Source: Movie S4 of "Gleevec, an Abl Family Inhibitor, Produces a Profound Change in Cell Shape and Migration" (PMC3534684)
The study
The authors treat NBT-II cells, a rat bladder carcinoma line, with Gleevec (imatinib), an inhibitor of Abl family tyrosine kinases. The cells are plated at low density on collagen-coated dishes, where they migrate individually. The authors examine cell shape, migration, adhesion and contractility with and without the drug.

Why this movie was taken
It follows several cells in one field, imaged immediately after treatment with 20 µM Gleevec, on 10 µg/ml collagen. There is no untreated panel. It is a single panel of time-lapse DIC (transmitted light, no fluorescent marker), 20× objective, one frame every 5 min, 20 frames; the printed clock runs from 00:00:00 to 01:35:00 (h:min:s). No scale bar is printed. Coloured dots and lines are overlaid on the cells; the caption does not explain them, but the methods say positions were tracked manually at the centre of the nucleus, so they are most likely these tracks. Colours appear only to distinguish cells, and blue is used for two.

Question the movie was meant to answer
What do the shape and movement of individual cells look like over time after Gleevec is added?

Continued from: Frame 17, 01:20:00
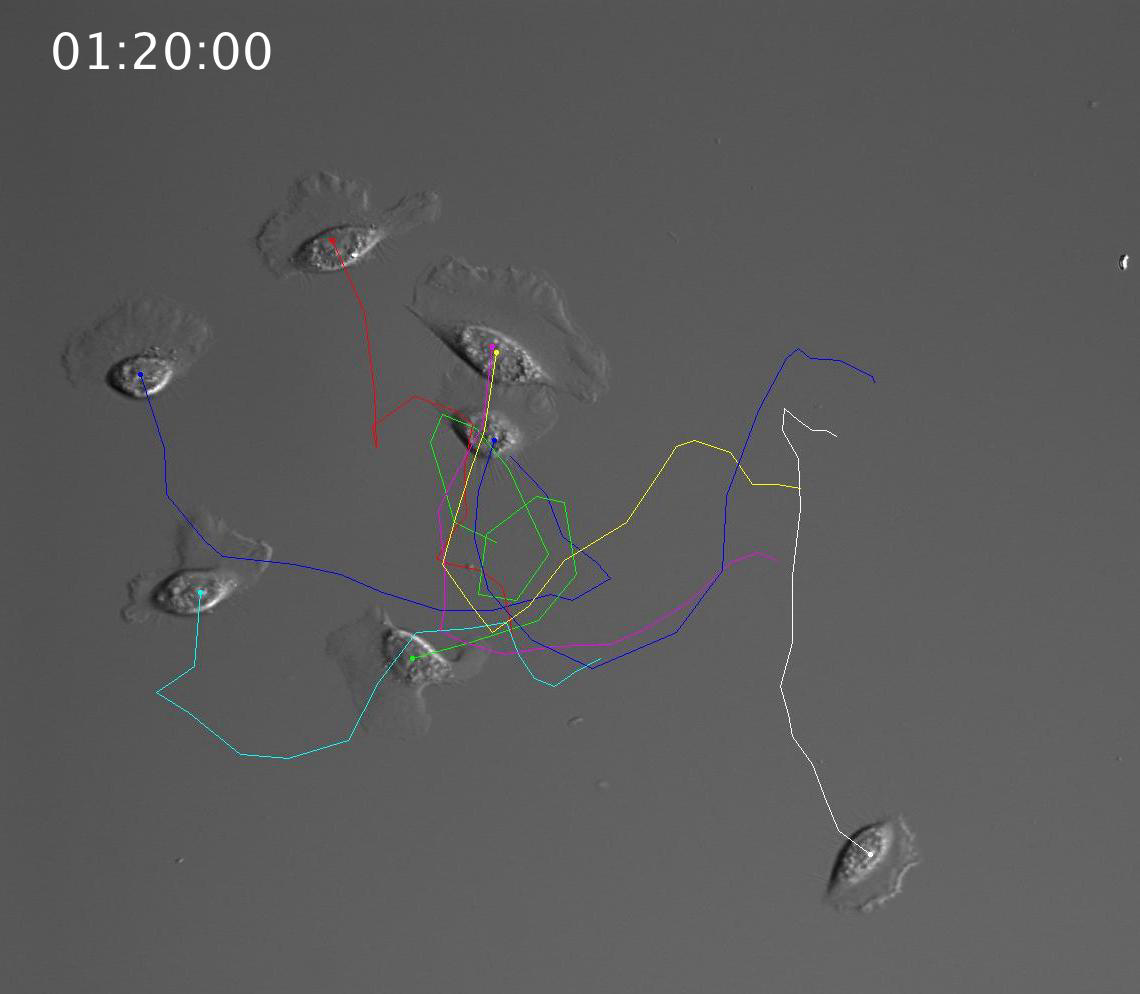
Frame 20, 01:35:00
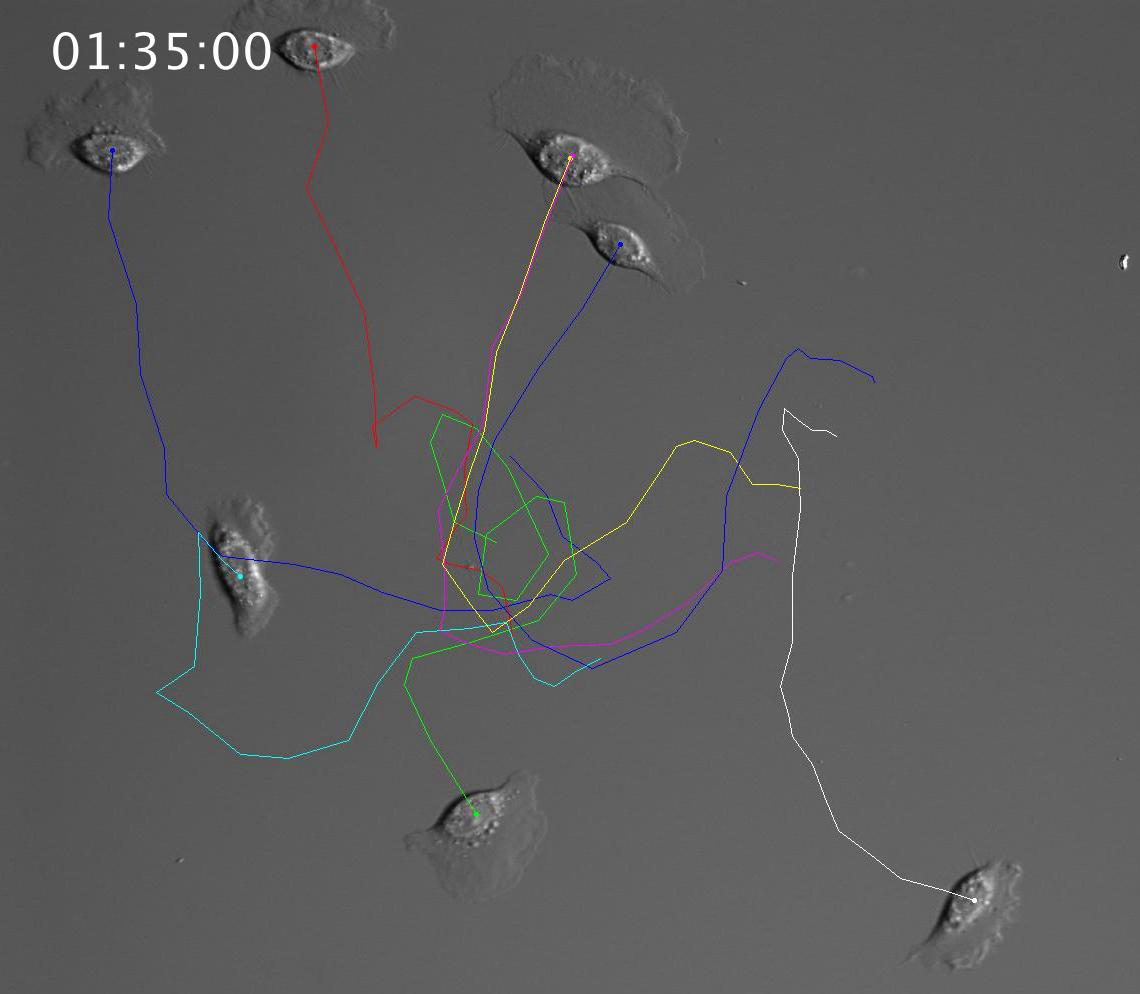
By 95 minutes in Gleevec, most cells travel as crescents with one broad lamella opposite a taut, contractile rear, which now carries only a few short fibres instead of the dense fringes some cells had at the start. Less rear anchorage or cleaner release could explain this, but adhesion itself is not visible. The tall, rounded cell supports the tug-of-war idea: its step falls to under half while it has several lobes, then it withdraws one flank, gathers a single fan, and its steps roughly triple. The fast loose-group cell briefly swaps a side arm from one flank to the other, zigzags, then absorbs it into its front.

The lower-left loose-group cell does the reverse. With no neighbour touching it, it spreads lobes around its edge, slows and doubles back a second time, so contact is not needed for turning.

The former chain cell shifts from behind the closely pressed pair to its flank, its lamella still meeting their rear as they advance at similar speed, probably held by adhesion or sharing guidance. The outlying cell stays slow.

Gleevec at this dose thus leaves protrusion and rear release working; whether it enhances them requires untreated cells.

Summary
NBT-II cells crawl by repeating a cycle. Actin assembly probably advances a lamellipodium, adhesions grip the collagen, and myosin contraction pulls the body and frees the rear. This cycle kept running for all 95 minutes in Gleevec. At 0 min, four cells sat loosely grouped and four formed a chain, several with dense fibre fringes. By 15–25 min the chain was breaking up, with neighbours held by thin tethers that later vanished, while cells turned sharply by rebuilding fronts. Crescents, with a wide lamella opposite a taut rear, appeared from about 30 min, and between 30 and 35 min all eight cells sped up together, their mean step nearly doubling and staying high. Around 40–65 min many cells crowded together: some backed away after contact, two pressed into a shared body, and others spread competing fronts. Afterwards most cells settled on one dominant front and dispersed along straighter paths, and by 95 min most were crescents with few rear fibres. The lower-left loose-group cell instead doubled back twice, and the outlying former chain cell stayed comparatively slow.

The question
Partly answered. After Gleevec, cells go from compact or modestly spread bodies, some fringed with fibres (0 min), to mostly crescents with broad lamellae and sparse, short rear fibres (95 min). Companion movies agree: an untreated cell has a domed body and long rear fibres over 10 min, whereas treated cells have wide, intact lamellae and few fibres, and one cell's lamella begins to enlarge within minutes of the drug. Movement also changes. Early tracks are short and often bent (25 min), whereas most late tracks are longer and straighter (95 min). Measured from the tracks, every cell's average step is longer in the last 30 minutes than in the first 25, about 1.4-fold to 3.8-fold. Most of the rise comes as the shared jump at 30–35 min rather than gradually, although single cells fluctuate afterwards. This describes behaviour in the drug but not its cause. The jump points to something common to all cells, such as the drug or recovery from handling, more than to release from neighbours; without untreated cells tracked over the same time, these stay open. Adhesion and contractility are only inferred from shape; in other epithelial cells, blocking Abl kinases reduces growth-factor-driven RhoA activity (PMC4422589).

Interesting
1. The two closely pressed chain cells end as one crescent whose front is about one and a half times as large as those of the other fast cells. Their tracking dots coincide, but near the middle of a body that still hints at two nuclear regions, so this is not evidence that nuclei merged. They may be tightly adherent or fused, or one may overlie or have engulfed the other. I am confident they travel as one, but unsure how. Differently labelled cytoplasms, with membrane and nuclear markers in confocal stacks, would separate these.

2. Contact has opposite outcomes: some cells retreat, while the fast former chain cell stays against the closely pressed pair from about 75 to 95 min. Cadherin adhesion might override contact inhibition, as E-cadherin does in neural crest cells (PMC4552721), or the cells might share guidance. Confidence is moderate for the behaviour and low for the mechanism. E-cadherin blocking and many scored collisions, with and without Gleevec, would test it.

3. Cells with several lobes tend to slow, then speed up when one front dominates. Competing protrusions may pull against each other until contraction or membrane tension selects a winner; in neutrophils, tension raised by one front suppresses others (PMC4900667). Confidence is moderate, since the slow outlying cell shows that one front is not sufficient. Traction maps with F-actin and myosin reporters, plus local Rac activation to impose a second front, would test it.

